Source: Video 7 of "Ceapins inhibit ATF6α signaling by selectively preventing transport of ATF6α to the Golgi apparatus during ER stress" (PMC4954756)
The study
ATF6α is a membrane-bound transcription factor of the endoplasmic reticulum (ER) that takes part in the response to ER stress. The authors use Ceapins, compounds found in a screen for modulators of ATF6α signalling, and image tagged ATF6α in human cells to study how they act.

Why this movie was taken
It is the vehicle (DMSO) condition of a compound addition and washout experiment; companion movies use Ceapins. Live human U2-OS osteosarcoma cells stably express GFP-ATF6α at low level; the single greyscale channel is GFP fluorescence. Spinning disk confocal, 37 °C, one frame per minute; the printed clock runs from -2 to 57 min. By the paper's convention, time 0 is the frame just before addition. About 17 min after addition, cells were washed once with PBS and given fresh medium without compound. No ER stressor is described for this movie. There is one panel and no scale bar is visible in the frames supplied.

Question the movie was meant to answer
What do the distribution and brightness of GFP-ATF6α do over time when vehicle alone is added and then washed out?

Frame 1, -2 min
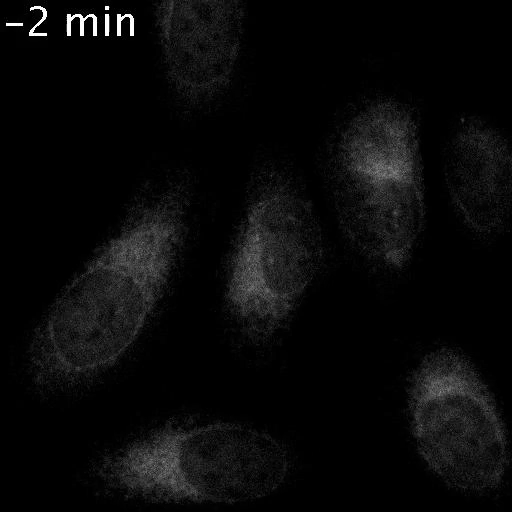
These U2-OS cells hold ATF6α in the ER, where it waits as a single-pass membrane protein with its stress-sensing domain in the lumen and its transcription factor domain, normally at the N-terminus, in the cytosol. From other work, ER stress releases it into COPII vesicles bound for the Golgi, where the proteases S1P and S2P cut it and free the cytosolic fragment to enter the nucleus and switch on chaperone genes such as BiP. In stressed U2-OS cells of this kind the GFP follows the fragment into the nucleus, and it collects in Golgi puncta when S1P is blocked (PMC4954757), so the reporter can show all three stations: ER, Golgi and nucleus. Vehicle addition and washout will test whether solvent, handling or repeated imaging alone redistributes that pool.

Before addition, the cells look like an unstressed baseline. GFP-ATF6α spreads diffusely through cytoplasm densest beside one flank or end of the nucleus, and it traces a thin nuclear rim, as expected because the nuclear envelope is continuous with the ER. The brighter juxtanuclear zone is probably thick, crowded ER, though without a Golgi marker some Golgi protein cannot be excluded. Nuclei are dimmer than this ER; their faint haze could be a little cleaved fragment, out-of-focus ER or autofluorescence. No cell shows a widespread array of bright foci, and signal is weak throughout, consistent with low expression.

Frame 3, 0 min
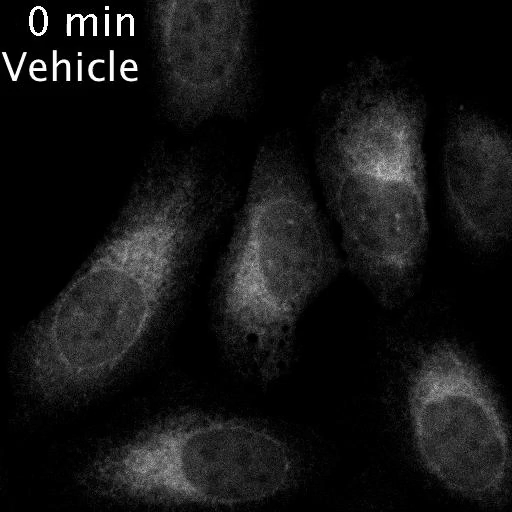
ATF6α stays in the ER and nuclear envelope, so the resting pool has not been redistributed. GFP does brighten in nearly every cell, modestly at -1 min and more clearly by 0 min, but juxtanuclear ER, nuclear interiors and outlying cytoplasm all gain signal together. The same structures simply scale up, about 1.3-fold plus a constant, so this is a change in detection and not in ATF6α; companion Ceapin-A1 and Ceapin-A7 washout recordings make the same step in their third frame, also before compound. New synthesis would not act so fast or so evenly, and cleavage should enrich nuclei relative to ER, yet nuclei remain dimmer by the same proportion. By the paper's convention this frame still precedes vehicle.

The stronger signal shows that ATF6α-bearing ER reaches well into the thin cell margins, where the central cell's ER skirts round, GFP-free bodies, probably vacuoles or lipid droplets. The few intranuclear spots, some already present at -2 min, may be nuclear-envelope infoldings. No widespread cytoplasmic foci have formed. The earlier faintness therefore cannot be credited to low expression alone, and brightness before 0 min cannot serve as a baseline.

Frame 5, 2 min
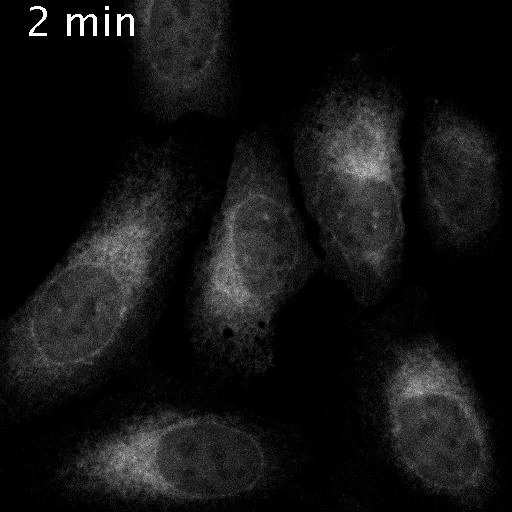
ATF6α stays in the ER and nuclear envelope through the first two minutes after vehicle addition, so neither solvent nor handling causes an immediate redistribution. Juxtanuclear ER remains the densest GFP pool, nuclei remain dimmer, and no array of cytoplasmic foci appears. In other work, stress-driven export to the Golgi and cleavage usually take longer, even with fast reductants such as DTT, so this rules out only a very quick response.

All the cells are displaced together in each of the two minutes after addition, which is stage or dish movement from handling, not migration. The central cell's nuclear rim sharpens as its upper-right neighbour's blurs, probably from a slight change in focal plane or tilt.

The intranuclear spots keep their places within these two nuclei, so they are stable structures, compatible with envelope infoldings but not proof of them. In the neighbour, dense ER surrounds a dimmer round patch, faintly visible before addition too. It may be the centrosome–Golgi region, which would argue against Golgi accumulation there, but no marker confirms this.

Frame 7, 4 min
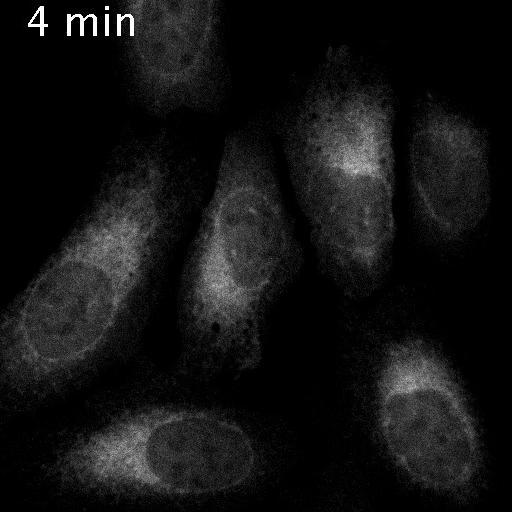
ATF6α still resides in the ER and nuclear envelope four minutes after vehicle addition, with no sign of export or cleavage. In every cell the juxtanuclear ER stays brightest, nuclei stay dimmer than it, and no array of cytoplasmic foci appears. That fits a resting pool, although export is probably too slow to judge yet.

The upper-right neighbour's nuclear rim sharpens at 3 min and softens again by 4 min, so the optical section is probably moving through the nuclear envelope rather than ATF6α moving along it. At 3 min two of its intranuclear spots join into a short streak, which strengthens the case for an envelope fold or channel crossing the nucleus, though GFP alone cannot prove it.

The dim round patch in this cell's dense ER is no longer distinct at 3 or 4 min. My centrosome–Golgi suggestion is therefore weaker: ER at another depth may now cover it, and its filling is not evidence of Golgi arrival.

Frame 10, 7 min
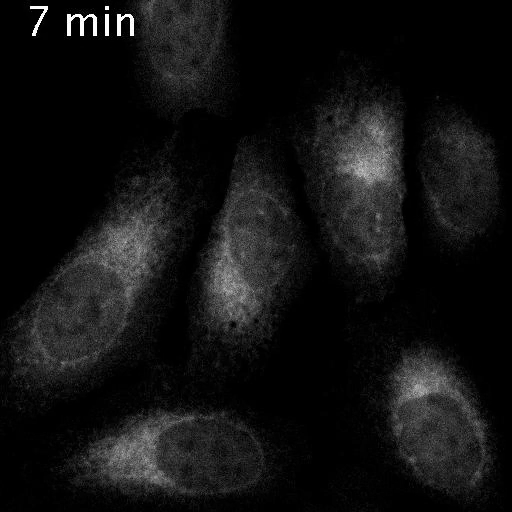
ATF6α remains in the ER and nuclear envelope seven minutes after vehicle addition, so solvent exposure has still not triggered visible export or cleavage. Juxtanuclear ER stays the brightest pool in the well-expressing cells, nuclei show no gain relative to it, and no array of cytoplasmic foci appears. Slower export is not yet excluded.

The central cell's lower margin loses GFP between 5 and 7 min, and its large round GFP-free body looks smaller. The margin fades instead of pulling back as a sharp edge, and the nuclear rim blurs at 5–6 min and then returns. The optical section has therefore probably moved out of this thin cytoplasm, though some retraction cannot be excluded. The whole field also shifts together, so this is not migration.

The upper-right neighbour keeps its aligned intranuclear spots through every frame, even as its rim softens. A structure extending through some nuclear depth, such as an envelope fold, would explain that better than briefly forming foci.

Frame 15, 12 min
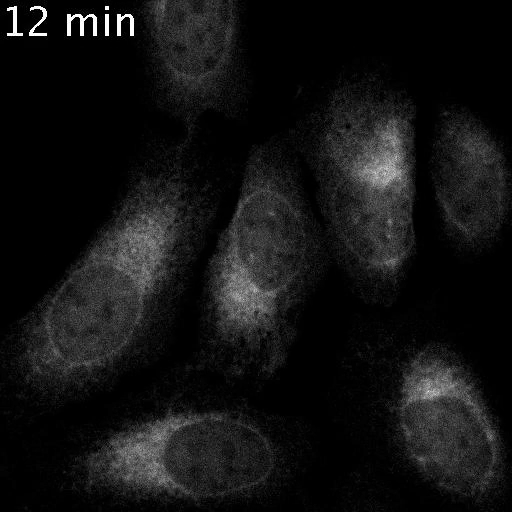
ATF6α still occupies the ER and nuclear envelope after 12 min in vehicle. Juxtanuclear ER remains the densest pool, nuclei gain no GFP relative to it, and no cytoplasmic foci spread through the cells. Basal export and cleavage, if any, therefore leave the visible pool almost unchanged.

The central cell's dense ER has meanwhile slid about 20° round its nucleus since vehicle addition, from the flank toward the lower end. The nucleus's two bright spots keep their orientation, so the ER has moved and the nucleus has not turned, although a drifting section could exaggerate this. The same cell's lower margin regains GFP from 8 min onward, so its earlier loss was probably focal drift.

In the upper-right neighbour, the dense ER looks more compact beside the nucleus from about 10 min. ER rearrangement or a shifted optical section could do this; Golgi accumulation is less likely, because the patch stays diffuse and the other cells show no such change. That cell's intranuclear spots link into a streak again at 10–11 min, supporting an envelope fold. Several nuclei contain darker patches, probably nucleoli. Their exclusion suggests that some of the nuclear haze is truly intranuclear, either a little cleaved fragment or autofluorescence, and it is not rising.

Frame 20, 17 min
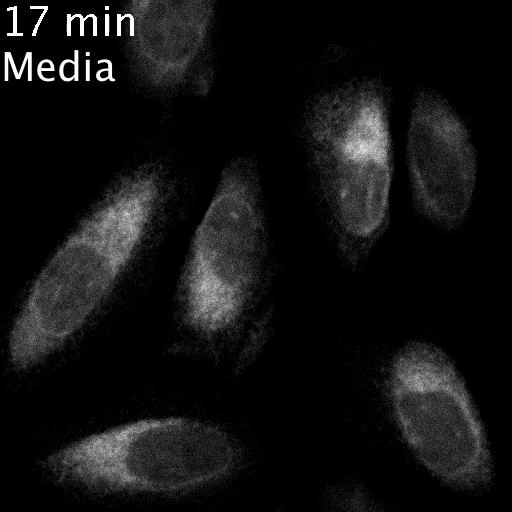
The cells abruptly narrow between 16 and 17 min, yet ATF6α stays in the ER and nuclear envelope. The clock marks PBS at 15 min and medium at 17; if those labels, like time 0, mark the frame just before addition, the cells draw up while still in PBS. At 16 min the signal dims by about a sixth but the outlines hold. By 17 min the gaps widen, and nuclei narrow: the left cell's loses about a quarter of its width but hardly any length. A higher focal plane would shrink both axes, so this is largely real retraction. Weakened adhesion is the probable cause, since PBS often lacks calcium and magnesium; in fibroblasts, adding magnesium to PBS raises adhesion strength about six-fold (PMC4094514). Osmotic shrinkage or cooling could contribute.

The thin margins do not all come in: a faint ragged strip stays beyond the upper-right neighbour's ER and a veil below the central cell, probably edges still attached. Retraction would crowd the ER, explaining the brighter juxtanuclear GFP without new synthesis. Nuclei remain dimmer and no cytoplasmic foci spread, so this mechanical upset triggers no visible export or cleavage yet.

In the neighbour, the narrowed nucleus carries a long lengthwise line where the spots were aligned, strengthening the envelope-fold interpretation.

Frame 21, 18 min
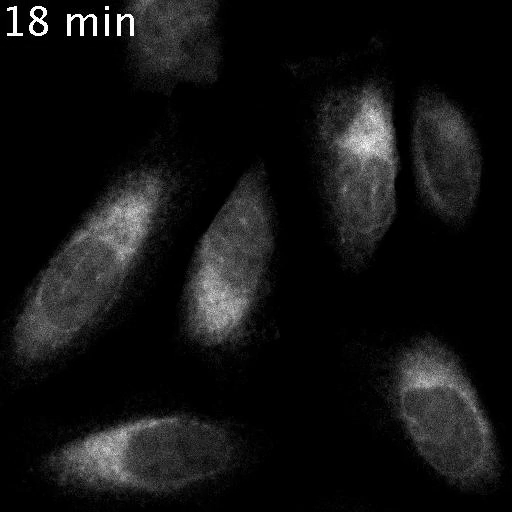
The cells stay drawn up about one minute into fresh medium, and ATF6α remains in the ER and nuclear envelope. Respreading is barely beginning: the upper-right neighbour's lower flank edges toward the central cell, narrowing their gap by about a sixth, while nuclei in the lower and left cells stay as narrow as at 17 min. The central cell loses nearly all of its faint lower margin and tapers at the opposite end. The uppermost cell pushes out a rounded lobe, bleb-like, as contracting cells often do.

The central nuclear rim dissolves into haze, as does the uppermost cell's, so the section probably now grazes the top of these nuclei and the overlying ER. Cleavage is a poor explanation, since the two lower cells keep dark, rimmed nuclei and no nucleus exceeds its pre-rinse brightness relative to ER by more than a trace.

The upper-right neighbour's ER condenses further into a bright wedge against the nucleus, probably crowding or a new depth; it remains diffuse, not Golgi-like. Its intranuclear line gives way to shorter, fainter streaks, as a fold cut at another level would.

The faint strand between the left cell's tip and the uppermost cell was already there before the rinse. It is probably an old contact that has held while the cells drew back.

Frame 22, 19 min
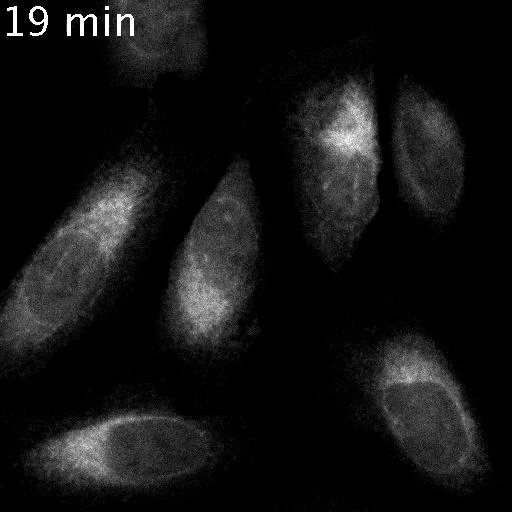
ATF6α stays in the ER and nuclear envelope two minutes into fresh medium, as the upper-right neighbour begins to respread: its lower flank has now closed nearly a third of the gap that opened toward the central cell. The other cells remain drawn up. The central and uppermost cells regain arcs of nuclear rim, so the haze at 18 min was a grazing optical section and not cleaved fragment filling their nuclei. The left and lower nuclei stay as narrow as at 17 min even with clear rims, which supports real retraction as the major part of that change, with focus contributing. The whole field also shifts together, so that movement is stage displacement and not migration.

The upper-right neighbour keeps its bright ER wedge, still diffuse, along with a spot and a streak inside its nucleus. The left cell's nucleus now shows a lengthwise streak as well. Envelope folds are therefore probably common in these cells, and nuclear narrowing may accentuate them. No cytoplasmic foci spread and no nucleus clearly gains GFP relative to its ER, so the rinse has not triggered visible export or cleavage so far.

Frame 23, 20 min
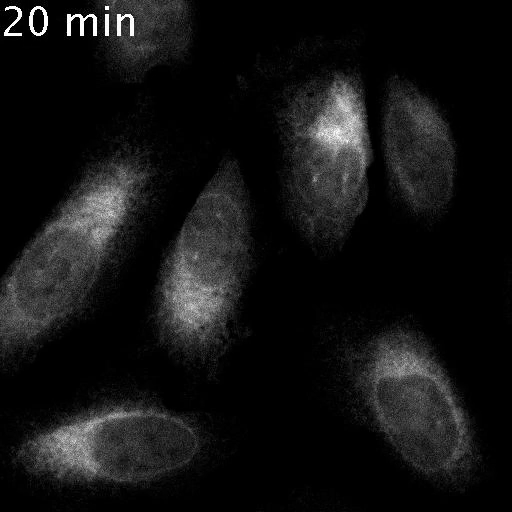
ATF6α remains in the ER and nuclear envelope three minutes into fresh medium. Juxtanuclear ER is still the densest pool, no cytoplasmic foci spread, and no nucleus clearly gains GFP relative to its ER. A single rinse has therefore not visibly mobilised the pool, though slower export remains possible.

Respreading continues, led by the upper-right neighbour, whose gap from the central cell has closed by more than a third since 17 min. The ragged strip left at its upper flank persists, with dimmer cytoplasm between it and the bright ER wedge, as if the old edge stayed attached and the cell is refilling toward it. The central cell recovers only a little faint GFP below its body, and the left nucleus is still narrow. The left cell's lengthwise streak gives way to faint curved lines, which suggests some change of depth too.

In the upper-right neighbour, the dense ER now tapers into the top of the nucleus, and the intranuclear spot and streak persist below it. That suggests envelope folds opening toward the juxtanuclear ER, though ER lying above the nucleus could look similar.

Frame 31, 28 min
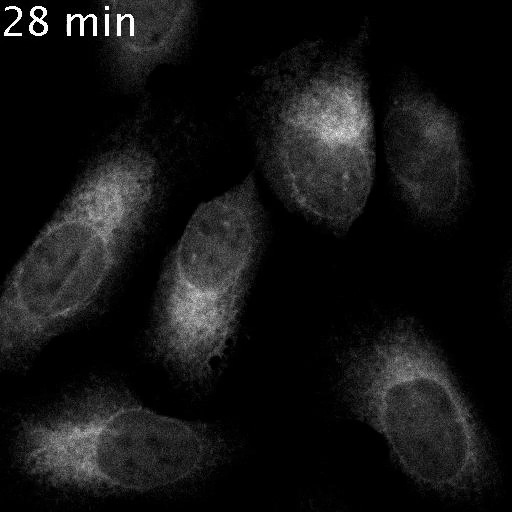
The cells respread quickly but unevenly during this interval, while ATF6α stays in the ER and nuclear envelope. The upper-right neighbour leads: its thin cytoplasm has restored the pre-rinse gap to the central cell by about 24 min, and its nucleus becomes rounder as its tapered lower end shortens. The left cell's nucleus regains about half of its lost width by 24 min, the bottom cell's most of it. The central cell's GFP-free bodies reappear in its lower margin from about 21 min. Renewed adhesion and actin-driven spreading would probably flatten cells and nuclei this way. A lower optical section may contribute to the clearer rims, but not readily to such different changes between cells.

The neighbour's bright ER wedge loosens into a broader, dimmer patch, supporting crowding during retraction over Golgi accumulation. Nuclei gain no GFP relative to ER, and no cytoplasmic foci spread, about 11 min after the rinse.

The central nucleus starts to turn: the line joining its two intranuclear spots swings about 15° by 28 min with their spacing unchanged, so the nucleus rotates as one body while the dense ER stays below it. The left cell's wider nucleus again shows a long streak from 24 min, so envelope folds, if that is what it is, do not depend on the earlier narrowing.

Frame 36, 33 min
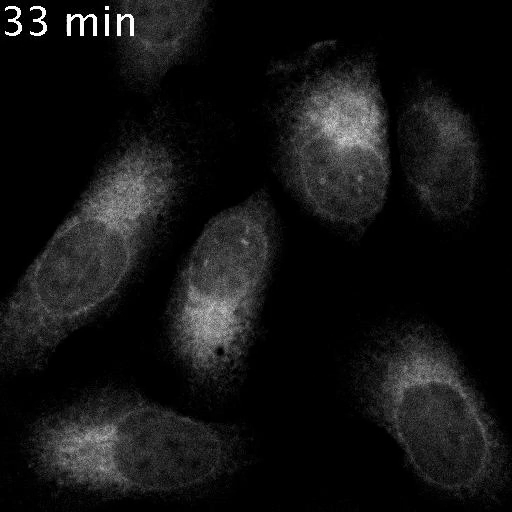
ATF6α stays in the ER and nuclear envelope about 16 min after the rinse: juxtanuclear ER remains densest, nuclei gain no GFP relative to it, and no cytoplasmic foci spread.

The central cell's nucleus turns quickly. The line joining its two intranuclear spots swings about 17° further between 28 and 33 min while their spacing hardly changes, so the nucleus rotates as a solid body. The dense ER stays below it, so the nucleus turns relative to that ER, although the cell's upper end leans the same way. In other cells, motors and actin flow acting on the nuclear envelope can do this. The spots' fixed relation fits structures anchored in the nucleus, such as envelope folds.

Respreading adds little further. The upper-right neighbour's thin flank carries a bright curved line along its edge at 29 and again at 33 min, probably a membrane ruffle or folded margin, perhaps carrying ER; a small bump beside the central cell at 32 min is gone a minute later, as a ruffle or bleb would be.

The left cell's nuclear streak lasts through 31 min, then fades although its rim remains. A fold leaving the optical section explains this simply, though it could also have flattened out.

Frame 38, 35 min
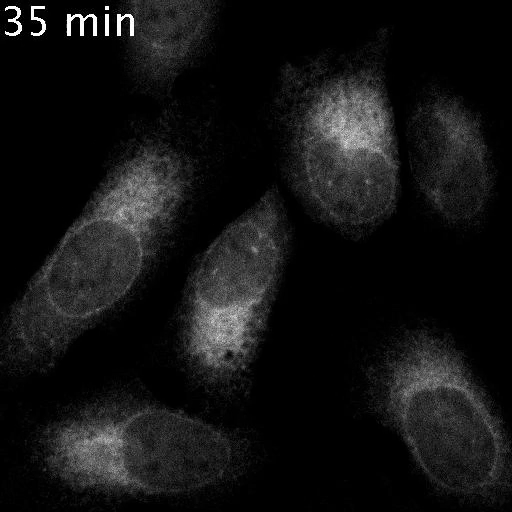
ATF6α remains in the ER and nuclear envelope about 18 min after the rinse, with juxtanuclear ER still densest, no nuclear gain relative to it and no spread of cytoplasmic foci.

The upper-right neighbour remodels its upper flank. The bright curved edge seen at 33 min is replaced at 34 min by a fainter line nearer one corner, and by 35 min thin, ER-bearing cytoplasm fills the flank out to two points. That sequence fits a ruffle settling into renewed spreading, with ER following. The same cell's opposite end becomes blunter. A lower optical section may contribute, since more GFP-free bodies appear in the central cell and its ER looks more open.

The central cell's nucleus pauses in its turn. Within it, a fine line runs between the bright spot and the envelope, visible from 33 min, clear at 34 and partly kept at 35, the best evidence yet that the spot belongs to an envelope fold.

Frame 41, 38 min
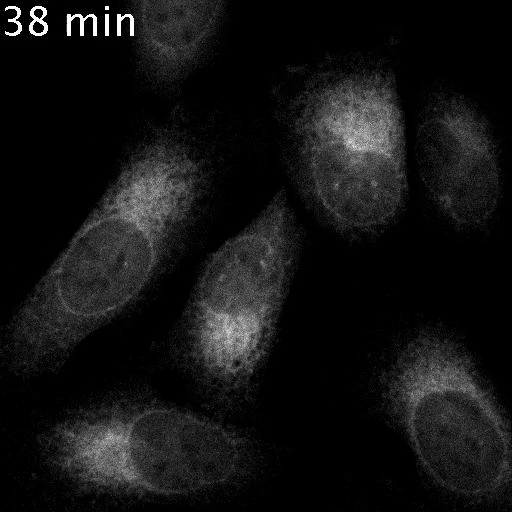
ATF6α remains in the ER and nuclear envelope about 21 min after the rinse. Juxtanuclear ER is still densest, nuclei gain no GFP relative to it, and no cytoplasmic foci spread, so handling has produced no visible delayed export or cleavage.

The central cell's nucleus turns about 10° further in the same direction, making about 45° since the rinse. The link between its bright spot and the envelope also becomes clearer: by 37 min the rim dips inward and a short line runs from it toward the spot, and at 38 min the rim still curls inward there. An infolding of the ER-continuous envelope explains this far better than a nuclear focus of cleaved fragment. In the left cell, a small spot sits beside a dark patch, probably a nucleolus, as tubular envelope invaginations often do in other cells (PMC9243388).

The upper-right neighbour's thin flank shows a bright ragged edge at 36 min, then dims, leaving faint remnants at both corners. Its margin is therefore probably still ruffling, and the renewed spreading I inferred at 35 min was not sustained, although changing focus could exaggerate the fading.

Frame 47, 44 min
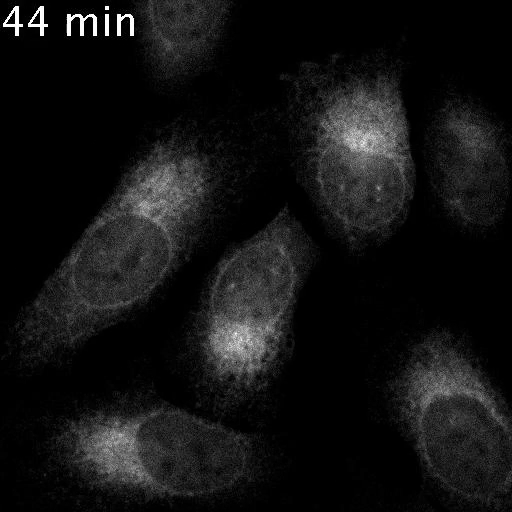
ATF6α remains in the ER and nuclear envelope about 27 min after the rinse, with no enrichment in nuclei and no spreading foci. By now a rapid stress response would often be visible in other work, so rinsing looks like a weak stimulus, if one at all, for ATF6α export.

The left cell's nucleus and juxtanuclear ER creep together along its long axis, away from its thin lower tail and relative to neighbouring nuclei. This is too uneven across the field to be stage shift alone; cytoskeletal coupling of nucleus and ER during slow migration is likely.

The upper-right neighbour keeps ruffling: its thin flank fills out at 39 min and dims by 40 min, a bright tuft appears at one corner at 41 min, and a faint ragged margin follows.

The central cell's inward-curled envelope approaches a smoother rim by 44 min as its adjoining spot fades. The fold may have opened or left focus; other rims blur meanwhile, favouring a focal or tilt contribution.

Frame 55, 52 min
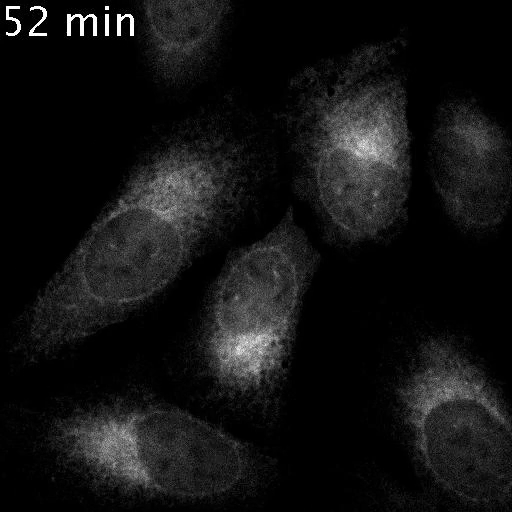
ATF6α remains in the ER and nuclear envelope about 35 min after the rinse. Juxtanuclear ER is still the densest pool, nuclei gain no GFP relative to it, and no foci spread, so even slower export now has little support in this vehicle condition.

The cells meanwhile keep moving, and their ER follows. The left cell's nucleus advances further along its long axis relative to its neighbours, while faint ER reaches farther ahead and the juxtanuclear ER loosens, as expected of slow migration. A bright wisp beside its front at 51 min is gone at 52 min; it is probably a ruffle, though passing debris is possible. The upper-right neighbour's flank shows a corner tuft from 47 min, then fills with thin, ER-bearing cytoplasm from 48 to 52 min, a more sustained extension than its earlier bursts.

The central cell's nucleus turns back by about 12° after holding steady since 38 min, so its rotation is reversible. Its fading intranuclear spot is clear again from 45 min and drawn out into a short streak from 47, although the nearby rim is now smooth. Its fold therefore probably persisted and left focus at 44 min rather than opening.

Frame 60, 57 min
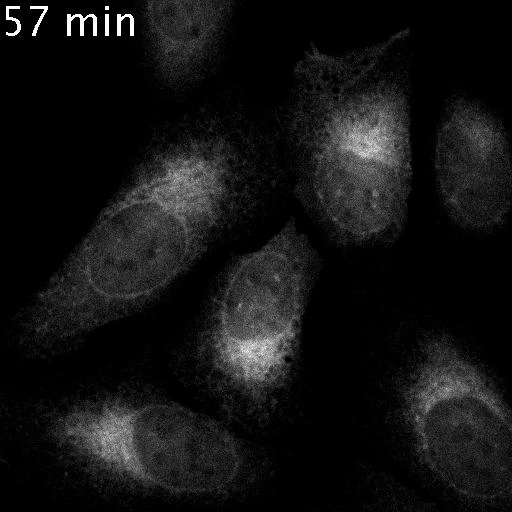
ATF6α ends the hour as it began, in the ER and nuclear envelope. Juxtanuclear ER remains the densest pool, nuclei stay dimmer, and no cytoplasmic foci have spread, about 40 min after the rinse. Vehicle, washout and repeated imaging therefore cause no visible redistribution, even though the cells retract, respread and migrate. A small, steady flux through the Golgi could still go unseen. In the companion recordings the reporter does respond, gathering into many cytoplasmic foci within 2 min of Ceapin-A1 and, with an ER stressor, collecting beside the nucleus over about 18–33 min, so its stillness here is informative. Focus changes make brightness less informative than location.

The upper-right neighbour keeps its thin flank extended. A corner tuft flares at 53 and 55 min, and by 56–57 min the margin forms a sharp, inward-curving edge between two points. That shape suggests ruffling giving way to an edge under actomyosin tension, strung between adhesions.

The central nucleus turns back a little further, undoing nearly half of its earlier rotation. Its two spots keep their spacing to the end; the lower one dims at 53–56 min and recovers at 57 without disappearing, as an envelope fold crossing a shifting optical section would.

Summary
ATF6α waits in the ER membrane; from other work, stress sends it to the Golgi, where cleavage frees a transcription factor for the nucleus. Here GFP-ATF6α stays in the ER and continuous nuclear envelope from -2 to 57 min. Juxtanuclear ER remains the densest pool, nuclei stay dimmer, and no widespread cytoplasmic foci form. Every compartment brightens together by 0 min, before vehicle; companion Ceapin washouts make the same step before compound, so detection changed and not ATF6α.

The cells themselves change more than ATF6α does. Between 16 and 17 min, after PBS is marked at 15 and as medium is marked at 17, they draw in and nuclei narrow, by about a quarter in the left cell, probably through weakened adhesion with some focal contribution. The juxtanuclear ER brightens, probably by crowding. Respreading starts within about two minutes, led by the upper-right cell, which regains its pre-rinse gap to the central cell by about 24 min, and that ER loosens. Then the central nucleus rotates about 45° by 38 min and partly turns back. The left cell's nucleus and ER advance along its long axis, while the upper-right cell ruffles and extends an ER-bearing flank, sustained from 48 min and ending with a curved edge at 56–57 min.

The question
With vehicle alone, GFP-ATF6α keeps its ER and nuclear-envelope distribution, both during exposure and for about 40 min after washout. The -2, 7, 19, 35 and 57 min frames show this: ER shape follows cell shape, but neither foci nor nuclear enrichment emerges. The companion recordings show what a response looks like: Ceapin-A1 gathers the same reporter into many foci within 2 min, and they disperse within a few minutes of washout; an ER stressor concentrates it beside the nucleus over about 18–33 min and later raises nuclear signal.

The movie answers clearly for distribution and only partly for brightness. GFP rises before addition, dips at 16 min, and juxtanuclear signal in most cells peaks around retraction at 17–20 min, so detection, focus and cell thickness confound intensity; no sustained vehicle-dependent trend can be assigned. Without a Golgi marker, small or steady Golgi traffic could be missed.

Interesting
1. Several nuclei contain persistent GFP spots and streaks, and in the central cell one links to an inward-curling rim at 33–38 min. They are probably nuclear-envelope folds carrying ATF6α; I am fairly confident. Z-stacks with lamin and ER-lumen markers, or correlative electron microscopy, would test this.

2. The cells retract around the PBS rinse and respread without visible ATF6α export. The ER may tolerate abrupt reshaping without strongly activating this pathway. Two companion washouts, whose PBS and medium labels are one minute apart and not two, show no such retraction, so time in PBS may matter. I am confident that ATF6α stays put, but less sure that adhesion loss drives the retraction. Rinsing for one or two minutes with and without calcium and magnesium at matched temperature and osmolarity, using z-stacks and a BiP reporter, would separate the causes.

3. The central cell's ER and nucleus move past each other in two steps. The dense ER slides from the nuclear flank to its lower end, mostly before the rinse, while the nucleus keeps its orientation. After about 20 min the nucleus turns about 45° as a rigid body, shown by two spots at fixed spacing, while that ER stays put. I am confident of the turning and moderately so of the ER shift, because section depth also changes. Three-dimensional imaging with nuclear, centrosome and microtubule markers, with and without nocodazole, would test whether microtubule motors drive it.

